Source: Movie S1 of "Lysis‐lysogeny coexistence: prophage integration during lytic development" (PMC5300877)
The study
The authors label phage DNA and the phage's integration site on the host chromosome in living E. coli, follow single infected cells, and ask how the positions of the two DNAs relate to the cell's fate, lytic or lysogenic.

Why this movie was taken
It is one of the example cells introducing the reporter system. The host is E. coli LZ731 (dam-), infected with fully methylated phage λWT-FP and imaged on a minimal-medium agarose pad at 30 °C. Overlay of phase contrast (grey) and three fluorescence channels. Red: TetR-mCherry bound to about 200 tetO repeats beside attB, the integration site. Yellow: SeqA-YFP on methylated phage DNA; it follows only the first two copies of each infecting DNA, as later copies are unlabelled. Cyan: gpD-mTurquoise2, a phage capsid protein made during lytic development. Single panel; images every 5 min; printed clock 0 to 200 min. The scale bar is probably 1 µm, as in the companion movies.

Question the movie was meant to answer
How do the phage DNA and attB spots move relative to each other after infection, and which fate does the cell take?

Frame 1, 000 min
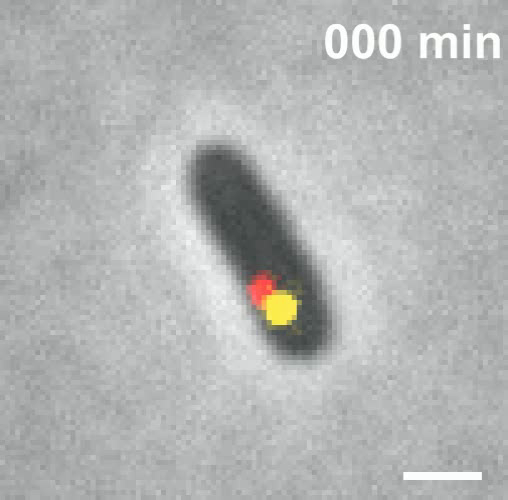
A single E. coli cell, probably about 3 µm long, has already taken in λ DNA, and the infection is at its undecided start. λ binds the outer membrane and injects its linear genome, which circularises in the cytoplasm. In the lytic pathway, the phage replicates, makes capsids and lyses the host. In the lysogenic pathway, CII drives expression of the CI repressor and integrase, and integrase with host IHF recombines the phage's attP site into attB. Integration requires the two DNAs to meet, so the experiment asks how they move relative to each other and whether that relates to fate.

The dam- host cannot methylate its own DNA, so SeqA-YFP concentrates only on the incoming methylated phage genome. Its one compact focus lies inside the cell, toward one pole, consistent with a single infecting DNA that has not visibly separated into two labelled copies. The chromosome shows one TetR-mCherry focus at attB in the same cell half, though two unseparated sister loci could look the same. The foci nearly touch, with centres roughly 0.3–0.4 µm apart. At light-microscope resolution, this shows proximity, possibly by chance, and not integration. No gpD-mTurquoise2 is detectable, so late lytic expression has not become visible; the fate remains open.

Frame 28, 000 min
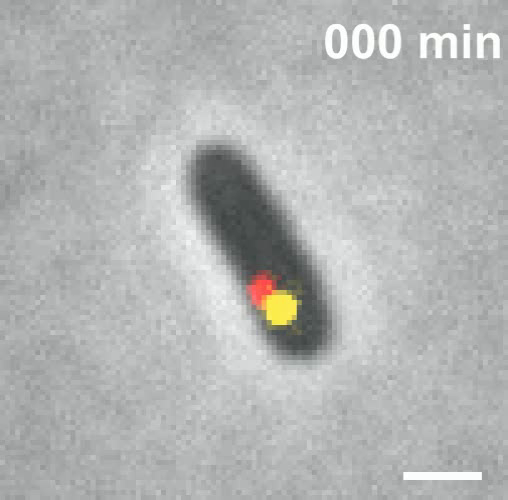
The infected cell is still at the same sampled instant: the clock reads 000 min throughout, so this is one time point held on screen and no biological time has passed. The unchanged SeqA-YFP and TetR-mCherry foci therefore do not show that the λ genome and attB are tethered or stay together; that can be judged only once later time points show whether the two DNAs separate or keep moving near each other. Likewise, the absence of gpD-mTurquoise2 adds nothing yet about fate, because late lytic genes such as D come on only after early transcription, replication and Q-dependent antitermination, which in other λ infections takes tens of minutes.

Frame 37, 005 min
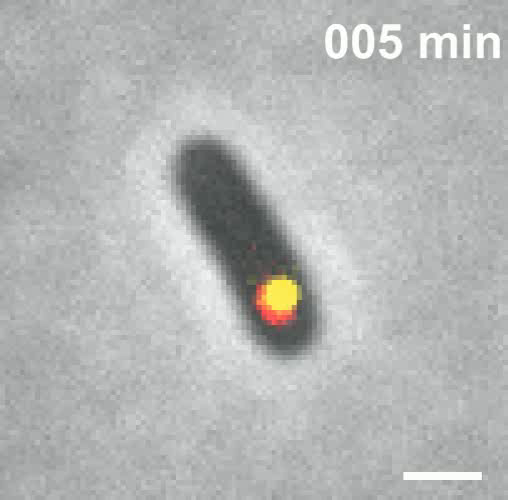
The chromosome's attB locus and the λ genome have moved closer together, and they have also swapped order along the cell. The TetR-mCherry focus, previously on the midcell side of the phage DNA, now lies largely under the SeqA-YFP focus and extends poleward of it. Their centres are probably 0.1–0.2 µm apart, although the overlap hides part of attB.

Measured against the cell poles, attB accounts for most of the lengthwise change, about 0.3 µm poleward, while the phage DNA keeps nearly the same distance from the pole. Both foci also shifted sideways together, which could partly be the cell rolling or channel misalignment. Chromosomal loci in other E. coli studies jiggle over similar distances in minutes, so random motion within the nucleoid can explain this encounter without active homing. The reordering argues against a rigid link but not against a flexible one. Neither focus has visibly split and no gpD-mTurquoise2 is evident, so integration and fate remain open.

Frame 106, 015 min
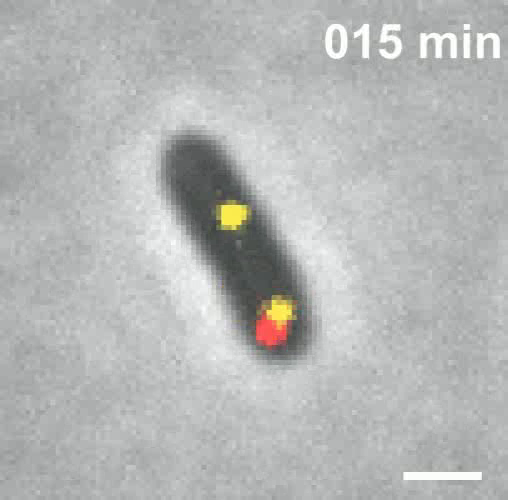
The infecting λ genome has probably completed its first replication, and its two daughter DNAs have separated. The single SeqA-YFP focus becomes two smaller foci, about 0.7 µm apart at 10 min and 1.3–1.4 µm apart by 15 min. Each daughter inherits one methylated strand, which SeqA binds, so the label splits between them; two phages that had overlapped earlier are a less likely alternative.

The daughters now explore different regions. One probably travelled almost 1 µm past midcell in the last five minutes, plausibly by diffusion, while the other lies about 0.3 µm from attB. That neighbour was poleward of attB at 10 min and is now on its midcell side, so proximity persists without a fixed arrangement, although foci identities could have swapped between samples. Crowding near the pole could keep them close without binding.

Early λ replication can precede either fate. The host has lengthened slightly and shows no convincing gpD-mTurquoise2, so neither integration nor commitment is shown.

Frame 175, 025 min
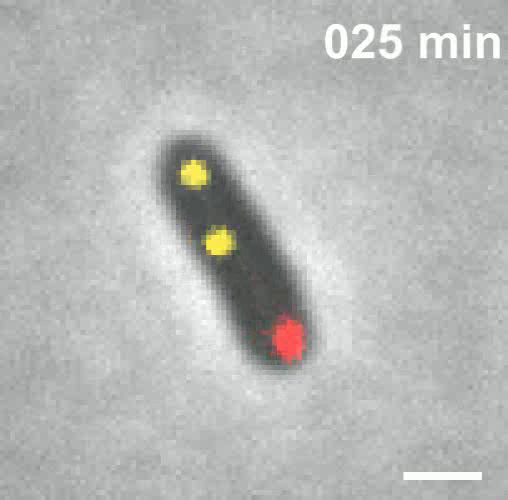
The λ copy that neighboured attB has left it, so their earlier closeness was transient and was probably not stable integration of that copy. By 20 min the SeqA-YFP signal forms one larger focus against the side of the cell near midcell, where the two phage DNAs probably overlap. This implies that the neighbour moved about 1.2 µm in five minutes, while attB stayed near its pole. By 25 min two smaller foci are separate again, one near midcell and one close to the opposite pole, about 1.5 and 2.4 µm from attB.

The reversals suit random wandering of free phage DNA better than directed transport, although five-minute sampling hides the paths. Because separate DNAs can evidently merge into one focus, the initial single focus could also have been two phages; that alternative is harder to dismiss than I suggested.

Later, unlabelled λ copies could still be near attB unseen. No gpD-mTurquoise2 is evident, so fate remains open.

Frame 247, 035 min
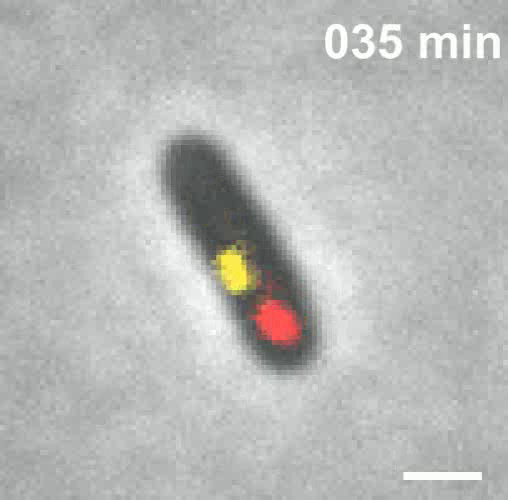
The two labelled λ DNAs have wandered back toward the attB half of the cell and come together again, but neither has reached attB. By 30 min both SeqA-YFP foci have shifted about 0.4–0.6 µm in that direction. By 35 min the farther copy has probably moved another 0.7–0.8 µm to join the nearer one, which barely moved, though they could have traded places unseen. One elongated focus now probably holds both copies partly overlapping, because it is larger than either focus alone.

The nearer copy's gap to attB shrank from about 1.5 to 0.9 µm by 30 min, partly because attB moved about 0.2 µm inward, then stayed nearly constant. Approach followed by a stall fits free DNA diffusing around the nucleoid better than sustained homing, and this gap rules out integration of the labelled copies at this moment.

The TetR-mCherry focus looks slightly broader, perhaps from sister attB loci starting to separate, but it is not resolved into two. No gpD-mTurquoise2 is evident, so fate remains open.

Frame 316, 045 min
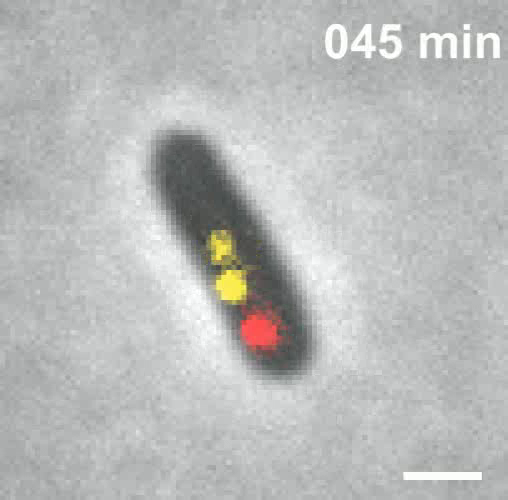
The two labelled λ DNAs remain clustered, then part again, and neither reaches attB. At 40 min SeqA-YFP forms one compact focus spanning much of the cell's width, about 1.0 µm from attB, so both copies probably still overlap. By 45 min two foci lie about 0.5 µm apart along the cell, the nearer about 0.7 µm from attB and the farther about 1.2 µm. The gap to attB widened and then narrowed, which continues to fit confined random motion rather than a steady approach. The farther focus is dimmer, perhaps because that copy is out of the focal plane.

attB stays near its pole as one TetR-mCherry focus, now more compact than at 35 min, which weakens my suggestion that sister loci were separating. The host has lengthened by perhaps 0.2 µm, so it is still growing despite infection. That does not discriminate between fates, and gpD-mTurquoise2 remains undetectable.

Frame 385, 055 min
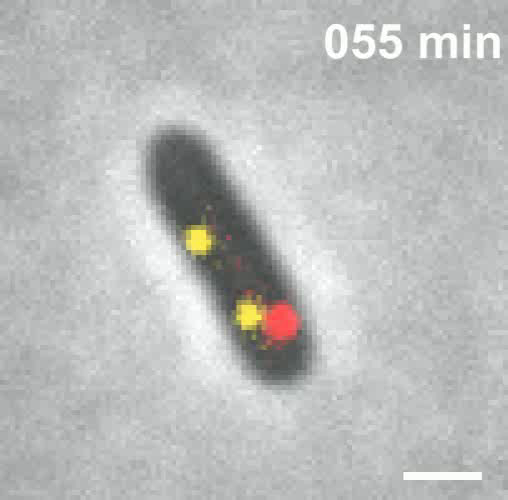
One labelled λ DNA approaches attB while the other drifts away, so attB is not drawing both copies in together. The nearer SeqA-YFP focus closes from about 0.7 µm to 0.6 µm at 50 min and 0.4 µm at 55 min, where it nearly touches the TetR-mCherry focus. The farther copy ends about 1.5 µm from attB.

Part of the last change comes from the chromosome: attB crosses about 0.4 µm to the other flank of the cell, while the phage DNA moves to the flank attB left. Independent diffusion probably explains this exchange, though some rolling of the cell could contribute. The encounter resembles the first one, which did not last, and side-by-side foci show proximity, not recombination.

The farther focus has regained brightness, supporting focal drift over label loss at 45 min. attB remains a single focus, the host lengthens slightly, and gpD-mTurquoise2 is still undetectable, so fate is open.

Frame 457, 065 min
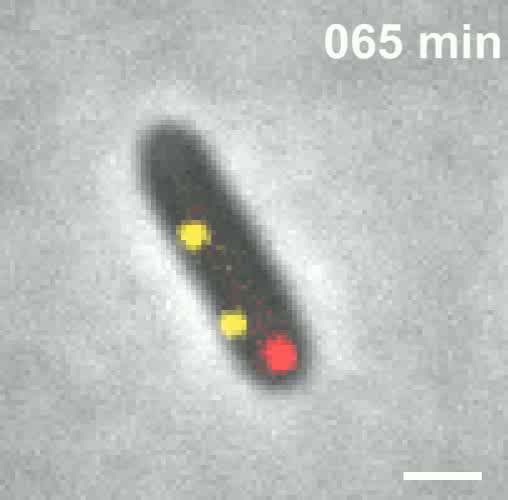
The labelled λ copy beside attB has left it again, so the second encounter also looks transient and probably did not leave that copy stably integrated. By 60 min its SeqA-YFP focus has moved about 0.5 µm toward midcell and off its flank, widening the gap to attB from 0.4 to about 0.85 µm. By 65 min it has moved about 0.6 µm back toward the pole and onto its earlier flank, yet remains about 0.7 µm from attB. The attB locus itself has drifted about 0.3 µm poleward over the ten minutes.

The second copy barely moves, ending about 1.9 µm from attB, mostly because attB retreats. These uncoordinated motions favour independent wandering over a tether, with the second copy perhaps confined by the nucleoid edge.

The cytoplasm shows no gpD-mTurquoise2 at 65 min: it is as dark and as neutral as at 60 min. Lytic commitment is therefore not yet shown.

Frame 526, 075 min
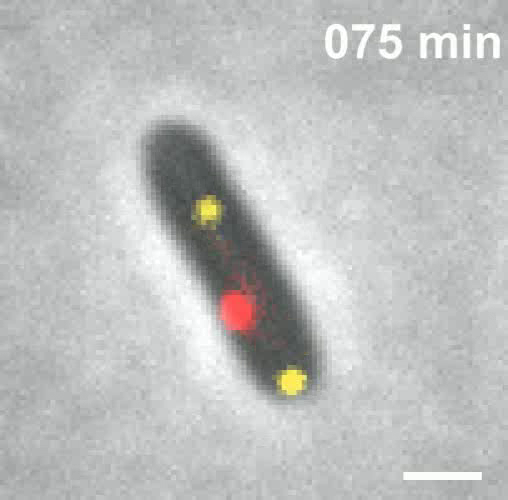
The attB locus meets a labelled λ DNA a third time and then parts from it, again by a large chromosomal move. By 70 min the nearer SeqA-YFP focus has probably travelled about 0.7 µm and partly overlaps attB, centres about 0.2 µm apart. By 75 min they are about 1.1 µm apart: that phage DNA lies at the cell pole, while attB has shifted about 0.7 µm toward midcell, between the two copies. This separation again argues against stable integration of that copy.

Such a displacement is large for local jiggling of a locus. It probably reflects nucleoid reorganisation, perhaps attB being repositioned during the host's replication cycle, although only one TetR-mCherry focus is resolved. The other phage copy stays in the opposite half, fading at 70 min and recovering by 75, consistent with focal drift rather than lost methylation.

The host keeps lengthening slightly. No gpD-mTurquoise2 is convincing in its interior, so fate remains open.

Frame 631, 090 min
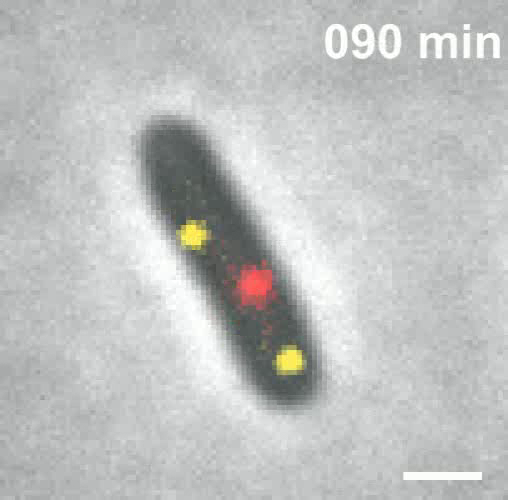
The attB locus continues toward midcell while a labelled λ DNA approaches it and then retreats, a fourth close approach that does not last. The copy at the pole leaves it, closing its gap to attB from about 1.1 µm to 0.8 µm at 80 min and 0.45 µm at 85 min. By 90 min it is back toward the pole, about 1.05 µm away. The foci never merge, so again nothing suggests integration of that copy.

attB drifts about 0.3 µm inward overall, consistent with the nucleoid repositioning I proposed, though sister loci remain unresolved. It now sits about midway between the two phage foci.

At 85 min both SeqA-YFP signals dim and the other copy appears as two patches about 0.3 µm apart, then one by 90 min. Movement during imaging is a likely cause; a real third labelled DNA would instead imply more than one infecting phage.

A very faint, even gpD-mTurquoise2 signal may be starting: the cytoplasm takes on a slight tint between 85 and 90 min, in both cell halves. It barely exceeds the earlier level, so late expression is only suggested and fate remains open.

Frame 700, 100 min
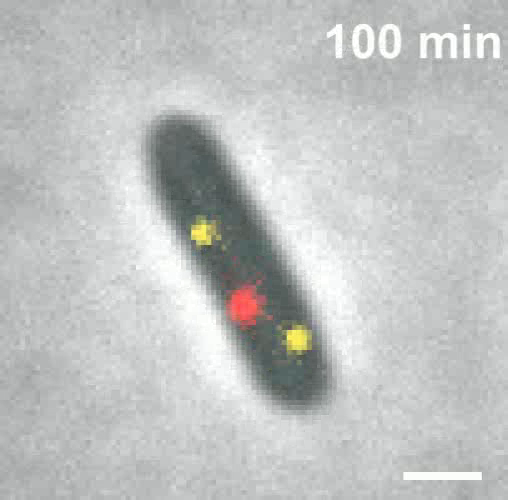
The infection is probably turning lytic: gpD-mTurquoise2 is accumulating as a faint diffuse signal, barely suggested at 85–90 min, distinct by 95 min and clearer through the cytoplasm by 100 min. The tint deepens at each sample, but it is still weak enough that a further rise is needed. Late genes such as D need Q, which lets RNA polymerase read past terminators downstream of pR′. Most of the templates are probably later, unlabelled λ copies, which would explain how expression spreads while the two labelled DNAs merely wander.

The attB locus jumps about 0.5 µm by 95 min, crossing to the other flank and partly back toward its pole, so my picture of steady repositioning toward midcell weakens. Its gap to the polar phage DNA shrinks from about 1.05 to 0.75 µm, then stays near 0.8 µm as both shift inward. The other copy remains about 1.05 µm away, so neither labelled copy is integrated.

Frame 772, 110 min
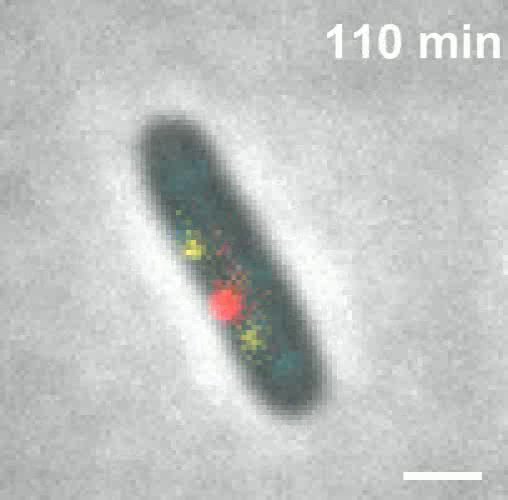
The infection is now committed to lytic development: gpD-mTurquoise2 keeps rising through 105 and 110 min, supporting the late expression I tentatively called at 100 min. The signal is still weak but no longer even, with faint patches near both poles and along one flank. gpD made in the cytoplasm may be concentrating where the nucleoid leaves room, or beginning to join phage heads, since it binds capsids as they expand during DNA packaging; these frames cannot separate the two.

Meanwhile both labelled λ DNAs end nearer attB, one on each side. Their gaps shrink from about 1.05 to 0.85 µm and from about 0.8 to 0.5 µm, the latter mainly because that copy crosses toward attB's flank. Approaching attB while capsid protein accumulates shows that proximity does not imply lysogeny. The SeqA-YFP foci dim and turn grainy, one partly recovering by 110 min, so defocus or motion is likelier than loss of DNA. The cell remains intact.

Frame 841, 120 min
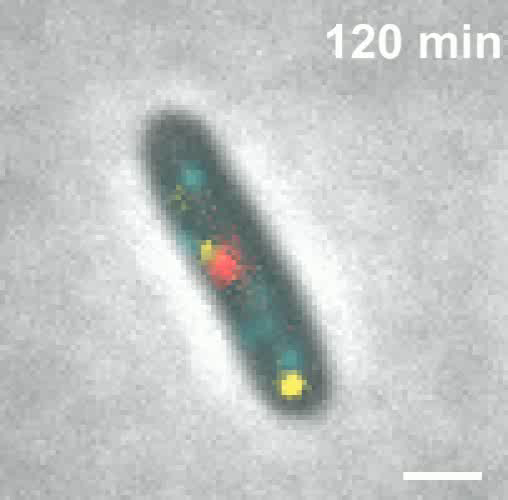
Lytic development is advancing: gpD-mTurquoise2 has brightened through the cytoplasm and gathers into more distinct patches toward both poles, along one flank and in the half between attB and the pole. Patchy gpD fits new phage heads clustering, or capsid protein crowded into spaces the nucleoid leaves free; single heads cannot be resolved.

The labelled λ DNAs now part company. One moves about 0.3 µm and then 0.5 µm poleward, ending about 1.75 µm from attB beside a gpD patch, which may be chance rather than packaging. attB itself shifts about 0.5 µm to midcell, and between 115 and 120 min it and the other copy converge from about 0.9 to 0.3 µm. This near-contact during late expression again separates proximity from lysogeny.

The polar SeqA-YFP focus is compact and bright again, so its earlier dimming was not label loss. A faint third patch may be a copy moving during exposure, or an additional phage DNA. The host remains intact.

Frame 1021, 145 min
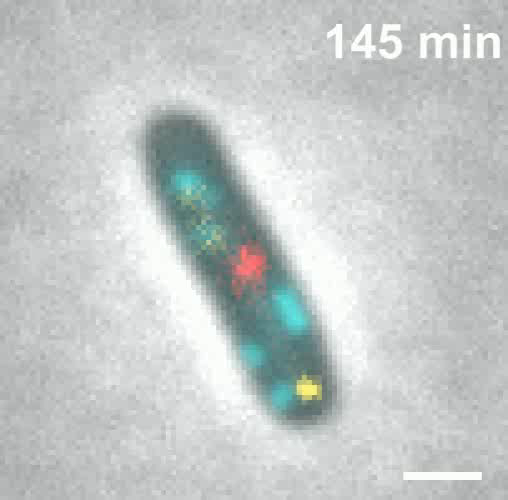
The lytic programme is now in its assembly phase: gpD-mTurquoise2 keeps rising and gathers into discrete patches, probably clusters of phage heads. At 125 min the brightest patch lies in the half away from the polar λ DNA. From 130 min a patch on one flank, in the attB half, overtakes it, lengthens and stays there, brightening, while smaller patches near that pole rearrange; the first patch persists more diffusely. Such persistence fits large particles crowded out by the nucleoid better than freely diffusing gpD. Other work sees similar gpD foci in lytic cells and suggests they are assembly centres (PMC5303824); packaging itself is not visible here.

The polar λ DNA stays 1.6–1.8 µm from attB. It overlaps a gpD patch at 130 and 140 min but lies about 0.35 µm from the nearest one by 145 min, so this is probably crowding at the pole rather than packaging of that copy.

attB remains near midcell, shifting across the cell, and its near-contact with the other copy ends. That SeqA-YFP signal is almost lost at 125 min, returns faint and grainy about 0.4–0.5 µm away at 130–135 min, then splits into dim patches over gpD. Bleed-through is unlikely because the brightest gpD patch lacks it; defocus or motion is likelier. The host remains intact.

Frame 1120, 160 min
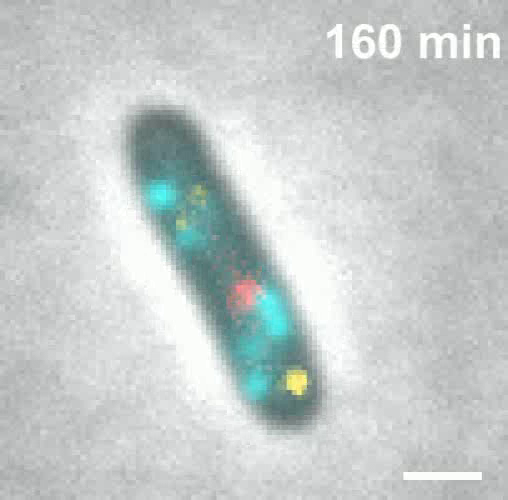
Late gene expression is still filling the cell with capsid protein while the host envelope holds: the gpD-mTurquoise2 patches brighten, and the cell stays phase-dark and intact. In other λ work, holin builds up harmlessly in the inner membrane until it triggers lysis, so virions can keep accumulating meanwhile. In the half with the dim phage DNA, the existing loose gpD patch tightens and shifts about 0.2–0.3 µm onto one flank by 150 min, where it persists and brightens as a compact round cluster; a second patch forms nearer midcell on the same flank. This fits a growing cluster of heads, though single heads remain unresolved.

The dim SeqA-YFP patches now lie about 0.3–0.5 µm from the compact cluster, so their overlap with it at 145 min was transient, although one still borders the second gpD patch. Neither gives a sign of packaging. The polar copy dims at 150 min and recovers, consistent with focal drift.

The gap between attB and the polar copy narrows from about 1.7 to 1.3 µm: the phage DNA first moves about 0.25 µm inward by 150 min, then returns, while attB shifts about 0.3 µm toward it overall. By 160 min attB abuts the large flank gpD patch, probably by crowding alone.

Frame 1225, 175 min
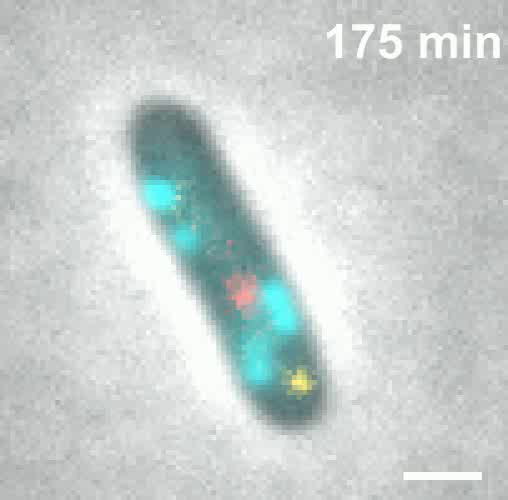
The lytic host is still accumulating capsid protein, and its gpD-mTurquoise2 clusters are consolidating. The two small patches facing the large flank cluster become one elongated patch by 170 min, while a diffuse patch in the other half condenses and brightens by 175 min. This fits phage heads gathering in the limited space around the nucleoid, although packaging cannot be seen. The clusters hold their places while growing.

The polar λ DNA crosses about 0.3 µm onto a gpD patch at 165 min, then returns to its flank by 170 min. Such a brief overlap suggests chance or crowding rather than packaging. attB stays beside the large gpD cluster, about 1.3 µm from that DNA, so neither approaches the other.

The second SeqA-YFP signal gathers into one dim patch between two gpD clusters at 170 min, then almost disappears. Defocus is plausible, but bleaching or loss of SeqA binding is possible if it does not recover. The cell remains phase-dark and intact, so lysis has not begun.

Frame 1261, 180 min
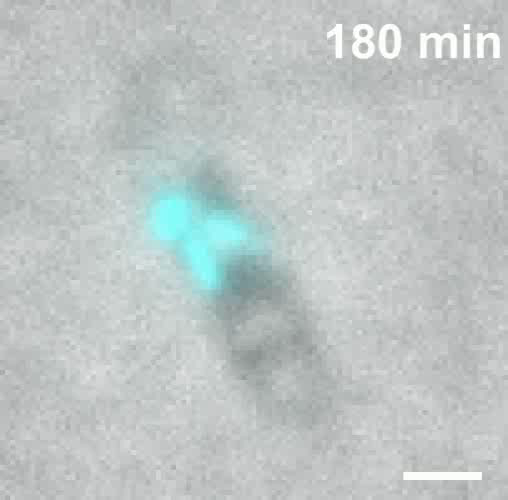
The host has lysed, completing the lytic fate: between 175 and 180 min it loses its phase-dark body and bright halo, leaving a faint, uneven ghost because its dense cytoplasm has escaped. The rod's outline persists over the attB half but is nearly gone at the opposite pole, where a faint plume reaches roughly 0.6 µm beyond the former cell end. The cell therefore probably burst there. In other λ work, holin opens the inner membrane, endolysin degrades the peptidoglycan and spanins disrupt the outer membrane, usually in an explosive event at a pole that leaves a rod-shaped ghost (PMC10865782).

The SeqA-YFP and TetR-mCherry foci both vanish, probably because the DNAs and their bound proteins spilled out or dispersed. gpD-mTurquoise2 persists as three bright clumps in the half toward the burst pole, while the half that held the large flank cluster is now empty. Two clumps sit close to the earlier pair on their flank; the third lies on the large cluster's flank but about 1.2 µm nearer that pole, as outflow carrying the cluster along would predict. Compact clumps surviving rupture favour particle assemblies over merely crowded soluble gpD, though not proof of complete virions. Repeated phage–attB encounters thus ended in lysis.

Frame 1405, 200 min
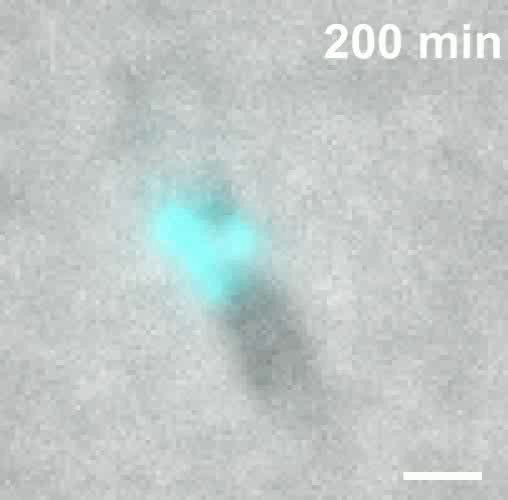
The lysed host does not recover: over the last 20 min its remnant stays pale, and neither the SeqA-YFP nor the TetR-mCherry focus returns, so their loss at 180 min was not a momentary focus lapse. The ghost's clear gaps begin filling in by 185 min, and it becomes smoother and slightly narrower, mostly by 185–190 min, probably as the torn envelope and leftover cytoplasm settle. The faint plume beyond the burst pole remains.

The three gpD-mTurquoise2 clumps shift only about 0.1–0.2 µm and keep their three-lobed arrangement; their edges soften, and the area they cover grows by roughly 15%, much of it by 185 min. Soluble gpD, or even free 60-nm phage heads in liquid, should diffuse away within seconds, so something holds this material: probably envelope debris, spilled DNA or the agarose. The slight softening may be particles loosening locally, though defocus could contribute. Infectivity is not shown.

Across the infection, the phage DNAs and attB moved largely independently and met repeatedly without lasting association, and the cell ended lytic. One cell cannot show whether encounters influence fate.

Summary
Λ injects its genome, and competing regulatory programmes lead either to integration at attB or to replication, virion assembly and lysis. At 0 min one SeqA-YFP focus lay 0.3–0.4 µm from attB. By 10–15 min it had become two, probably daughters of the first replication, although two overlapping phages remain possible. These DNAs wandered, overlapped again (20 and 35–40 min), and repeatedly approached and left attB, which itself moved, sometimes by more than 0.5 µm in five minutes. The host kept growing.

A very faint gpD-mTurquoise2 tint was suggested at 85–90 min, became clear by 95–100 min and rose strongly by 110 min, reporting late lytic expression. From 110–145 min it gathered into patches, probably phage heads clustering where the nucleoid left room. The patches brightened until 175 min while the envelope held, consistent with delayed, holin-timed lysis. Between 175 and 180 min the cell ruptured, probably at the pole opposite the attB half, and lost both DNA foci, leaving a ghost with gpD clumps that persisted to 200 min.

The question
The movie answers clearly for fate and partly for motion. Rising gpD-mTurquoise2 (100–175 min) and rupture (180 min) show a lytic outcome. The labelled phage DNAs and attB moved largely independently: at least one copy nearly touched or overlapped attB at 0–15, 55, 70 and 120 min, with a looser approach at 85 min, and they separated each time, as at 20, 60, 75 and 90 min and again after 120 min. This fits chance encounters better than sustained homing or a tether, and the labelled copies showed no stable integration. Five-minute, two-dimensional sampling hides paths and brief contacts, and later λ copies are unlabelled. One lytic cell cannot show whether encounters affect fate.

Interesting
1. The host lengthened from about 3.0 to 4.7 µm by 175 min without dividing or showing two resolved attB foci; elongation slowed from about 11 to 6 nm/min after gpD appeared. λ Kil, which blocks FtsZ ring assembly (PMC3961180), could contribute, but so could a normal long cell cycle or cohesive or tetO-stalled sister loci. Growth is certain, the cause unsure. Compare uninfected cells and *kil* mutants, imaging FtsZ and an origin marker.

2. One labelled λ DNA roamed early, yet from about 120 to 175 min a focus stayed near one pole. Nucleoid exclusion or crowding could trap it; focus identity is uncertain, so confidence is moderate to low. Track many cells faster with a nucleoid stain, comparing head-assembly mutants.

3. The gpD clumps survived lysis and stayed within the ghost for 20 min; a lysed cell in a companion movie also kept its gpD clumps. Heads may be held by debris, DNA or agarose, delaying virion release. Retention is clear; its composition is not. Test with DNase, electron microscopy, packaging mutants and lysis in liquid.

